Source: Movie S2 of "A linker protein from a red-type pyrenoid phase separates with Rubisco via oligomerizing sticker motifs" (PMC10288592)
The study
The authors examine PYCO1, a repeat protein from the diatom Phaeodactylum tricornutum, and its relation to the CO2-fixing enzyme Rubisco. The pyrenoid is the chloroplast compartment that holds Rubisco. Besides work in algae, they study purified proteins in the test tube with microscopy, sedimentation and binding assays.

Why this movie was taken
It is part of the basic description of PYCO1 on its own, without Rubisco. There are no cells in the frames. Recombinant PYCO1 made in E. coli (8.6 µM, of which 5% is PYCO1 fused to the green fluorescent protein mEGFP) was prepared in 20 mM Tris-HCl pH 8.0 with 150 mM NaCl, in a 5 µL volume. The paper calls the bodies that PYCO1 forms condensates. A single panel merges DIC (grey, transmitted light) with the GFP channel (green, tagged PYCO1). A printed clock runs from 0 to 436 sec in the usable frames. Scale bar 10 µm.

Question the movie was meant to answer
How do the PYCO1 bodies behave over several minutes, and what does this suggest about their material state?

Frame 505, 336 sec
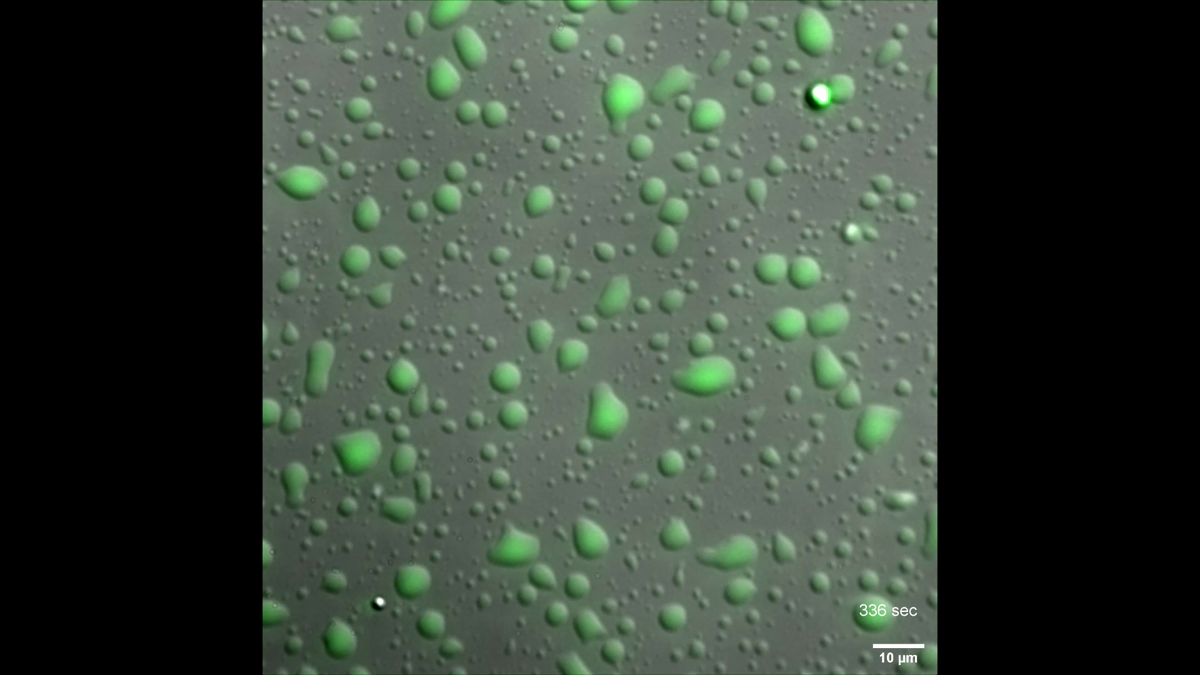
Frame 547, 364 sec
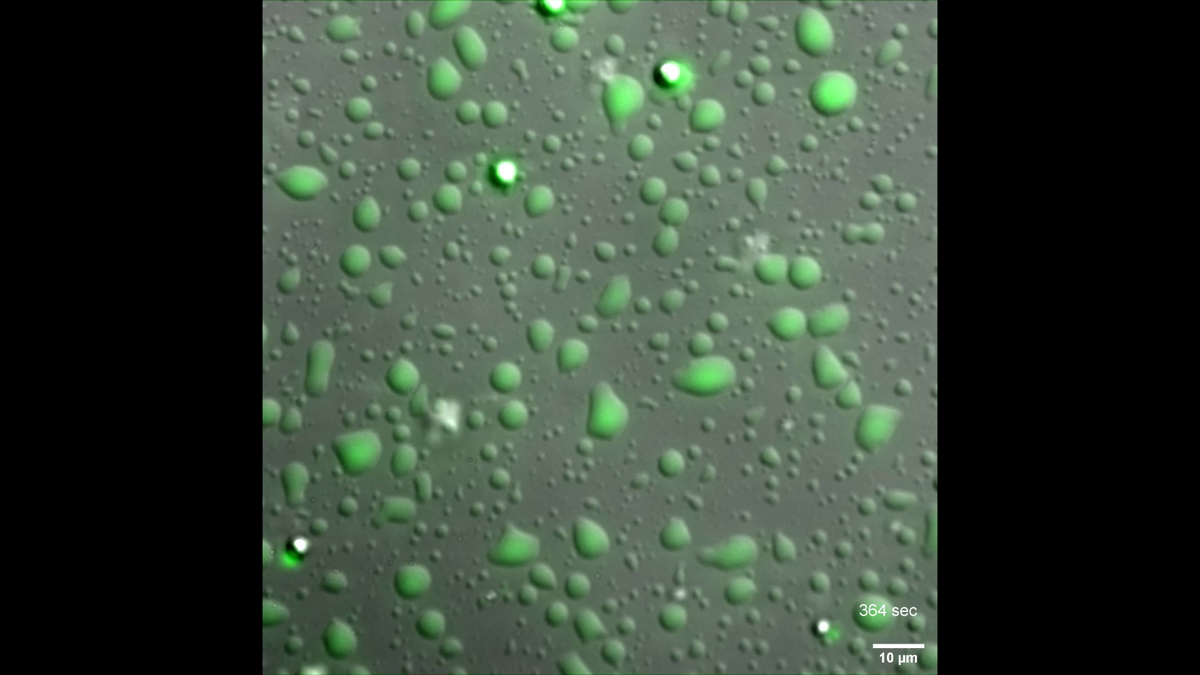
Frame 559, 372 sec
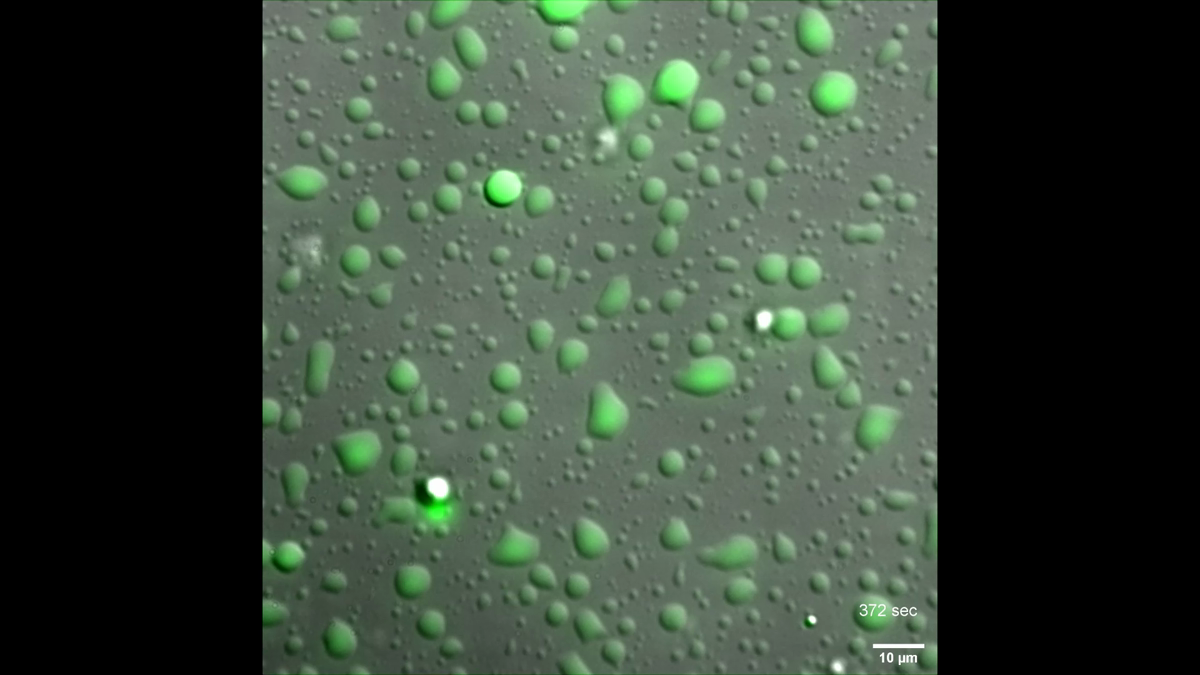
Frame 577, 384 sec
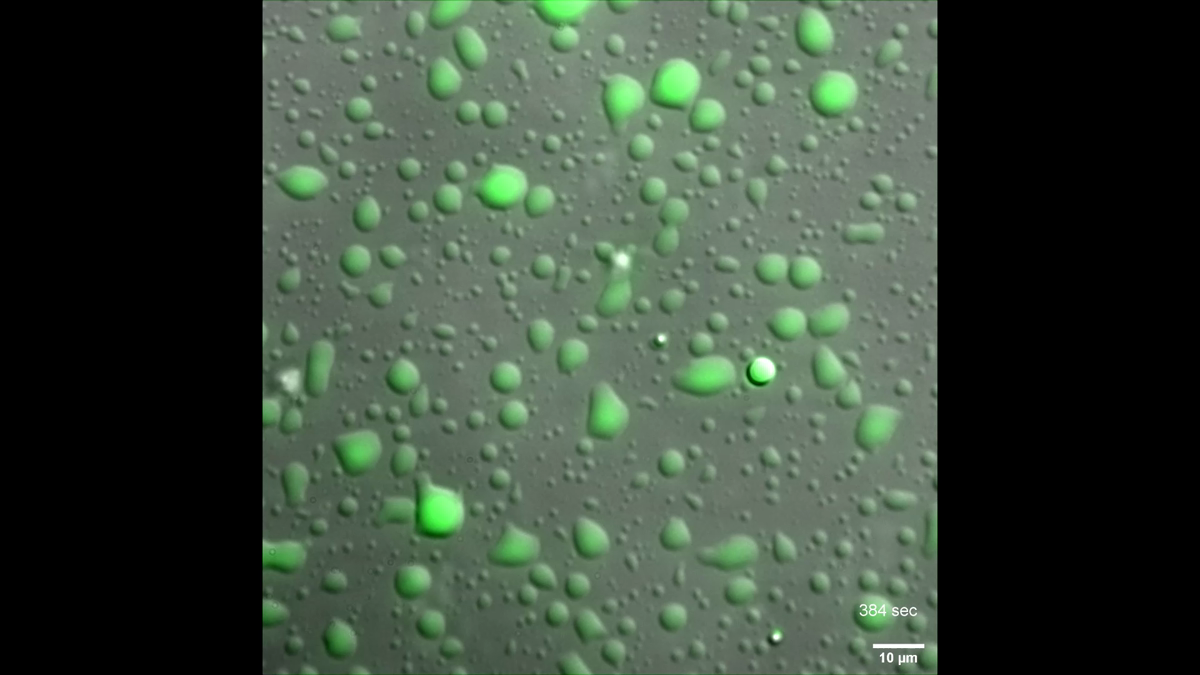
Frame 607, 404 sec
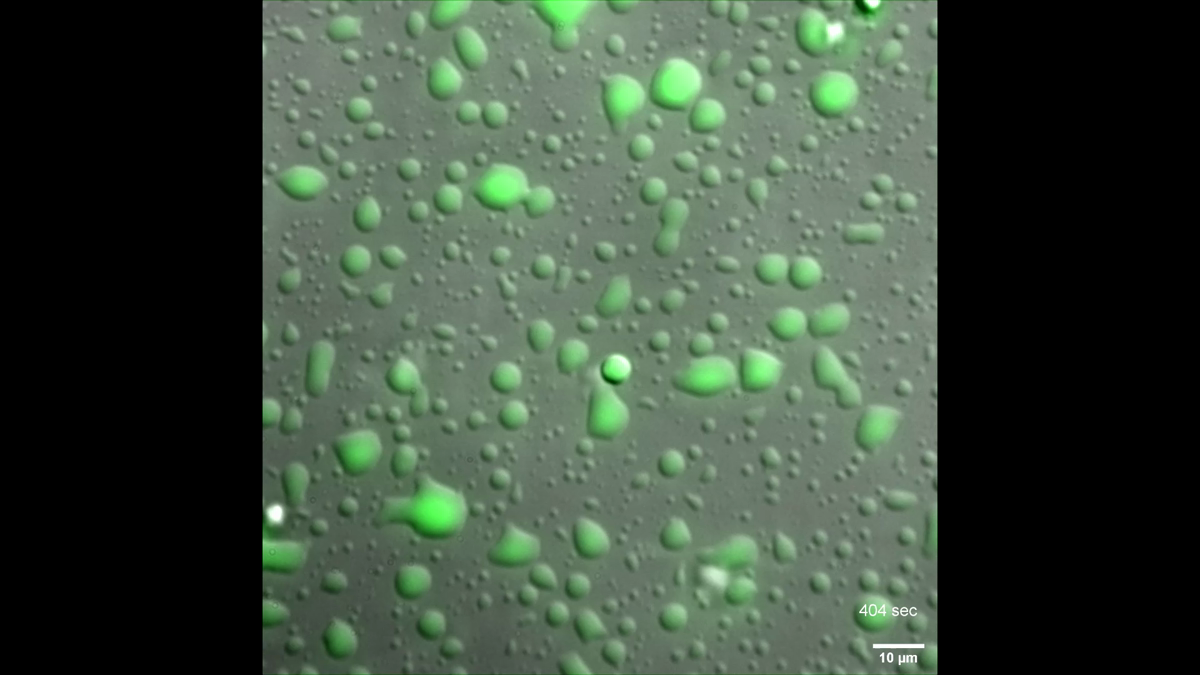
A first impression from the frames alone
A second wave of large droplets arrives late, against simple size-sorted settling. Frames: arrivals thin out from about 110 to 330 sec, then several droplets among the largest and brightest in the movie land from 336 sec onward. Established knowledge: larger droplets of equal density sink faster, so from a still, finite layer they should arrive first. Inference: the late large droplets probably grew by coalescence in suspension, came from higher in the drop or from outside the field by flow, or detached from another surface. A change in conditions such as evaporation could also make new dense phase.

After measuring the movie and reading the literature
Protein droplets settle in two waves
In one movie of purified pyrenoid protein, droplets rain onto the glass, the rain nearly stops for about two minutes, and then a second shower of distinctly larger droplets lands, preceded by a rising green haze whose cause is untested.

The test that would name the cause, a full-depth view of a sealed drop over several fields, does not exist here, and the one test of a moving front that the movie allows came out against it: haze brightens across the whole field at nearly the same time. What follows is a solid observation in one field with an unproven cause.

Purified PYCO1 forms dense droplets that sink, stick to glass and merge. Landings of at least 4 um fall from 13 per 40 s to none at 280-320 s, then return. All 9 confirmed landings of at least 7.5 um added diameter come at 336 s or later. Stricter sizing gives medians of 3.3-3.7 um up to 330 s and 4.9 um after. Large suspended drops show the same gap and return. The late wave is not a higher number of drops overall: landings of at least 4 um are no more frequent than the earlier average. It is a return after a lull, rich in large drops. The stage did not move.

Suspended drops drift mainly down the image at 0.7-1.1 um/s throughout, so the liquid was not still. The green excess between bodies is flat for about 200 s, then nearly doubles, beginning about 100 s before the first large landing. This is a merged display, so haze is less secure than the landings.

'Large should land first' is weaker than it looks. From the paper's dense-phase concentration, drops should be only about 1% denser than buffer. An 8-9 um drop would fall roughly 75-280 um in the time available, probably less than the depth of an open 5 uL dome like the one drawn in Fig. S2G. Large drops from high up can properly land late. Nor was the early phase size-sorted: numbers fell, size did not. A still, uniform suspension would still not give a near-stop followed by a coarser cohort.

I favour uneven supply from above or from elsewhere in the drop (about 45%). Sweep-up during falling, evaporation, release from another surface and chance all remain open.

Movie S3 does not repeat the pattern. The text, Fig. 2 and Figs. S2, S3, S5 do not report it. The nearest paper opened shows repeated sedimentation waves in fuelled coacervates. What is left is a single unfuelled, unreplicated case of ordinary physics, mainly a caution about reading droplet size at one time and place.

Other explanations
1. Coalescence while falling ('rain') from higher in the drop, no patch or flow needed, about 22%. FOR: late drops larger; slow sinking leaves height; field-wide haze is compatible with a layer above. AGAINST: predicts gradual coarsening, yet size was flat and volume supply fell tenfold before the jump. No growth model run.

2. Evaporation concentrating protein and salt, making new dense phase, about 13%. FOR: haze rises field-wide and together; more salt and protein favour demixing in the source; Fig. S2G shows an open drop. AGAINST: new drops should start small, but the cohort is large when first seen. No evaporation measurement.

3. Release from the air surface or another wall, or a disturbance, about 10%. FOR: abrupt coarse cohort. AGAINST: no stage or focus jump; haze builds slowly. Source surface out of view.

4. Chance in one small field, about 8%. FOR: n = 9 large landings, one field, no replicate, and total counts >=4 um are not above the earlier average. AGAINST: sizes, suspended drops and haze all change.

5. Display or detection artefact, about 2%. Haze comes from a merged display, not raw GFP: green-channel background stayed near 113 while grey fell during the lull, so haze is less secure than landings. Landings are visible by eye.

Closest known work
Nearest: PMC11865504 (opened, passages). Fuelled coacervate droplets nucleate at the top of a synthetic cell, grow, sediment and fuse in repeated waves lasting minutes. Same: pulsed sedimentation. Different: chemical fuel, repeated cycles, closed compartment. Left as new here: one lull and coarser second wave in an unfuelled protein droplet sample, unreplicated.

PMC8160217 (opened, passages): compartments in an evaporating sessile drop coarsen while advected, about 6 um/s, attributed to Marangoni flow. Same: flow carries growing drops. Different: dextran/PEG, evaporation-triggered, no settling wave.

PMC12291466 (opened, passages): PopZ condensates sized in suspension; warns that DIC misses large sparse condensates, possibly because of settling time. No time-resolved landing.

PMC10104779 (opened, searched for settling words, none): size distributions from nucleation and coalescence.

PMC10847435 (abstract only): coacervates in an evaporating drop.

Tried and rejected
Went against my reading: haze has no upstream-first order; late count of >=4 um drops not above the earlier mean; early size did not fall with time; drift did not clearly change at the wave; Movie S3 lacks the pattern; grey background slope gave no sign of a meniscus change; absolute green background was flat in the lull, so haze is a green-minus-grey excess.

Failed methods: tight backward tracking lost most large drops, replaced by forward tracks and montages. Raw nearest-neighbour drift was diluted by still highlights. Sinking speed was not calibrated; three drops were visible about 20, 20 and 34 s before landing, too few to test Stokes scaling. A few half-maximum sizes (4, 168, 436 s) are inflated by weak signals. The 436 s 'landing' was rejected by eye.

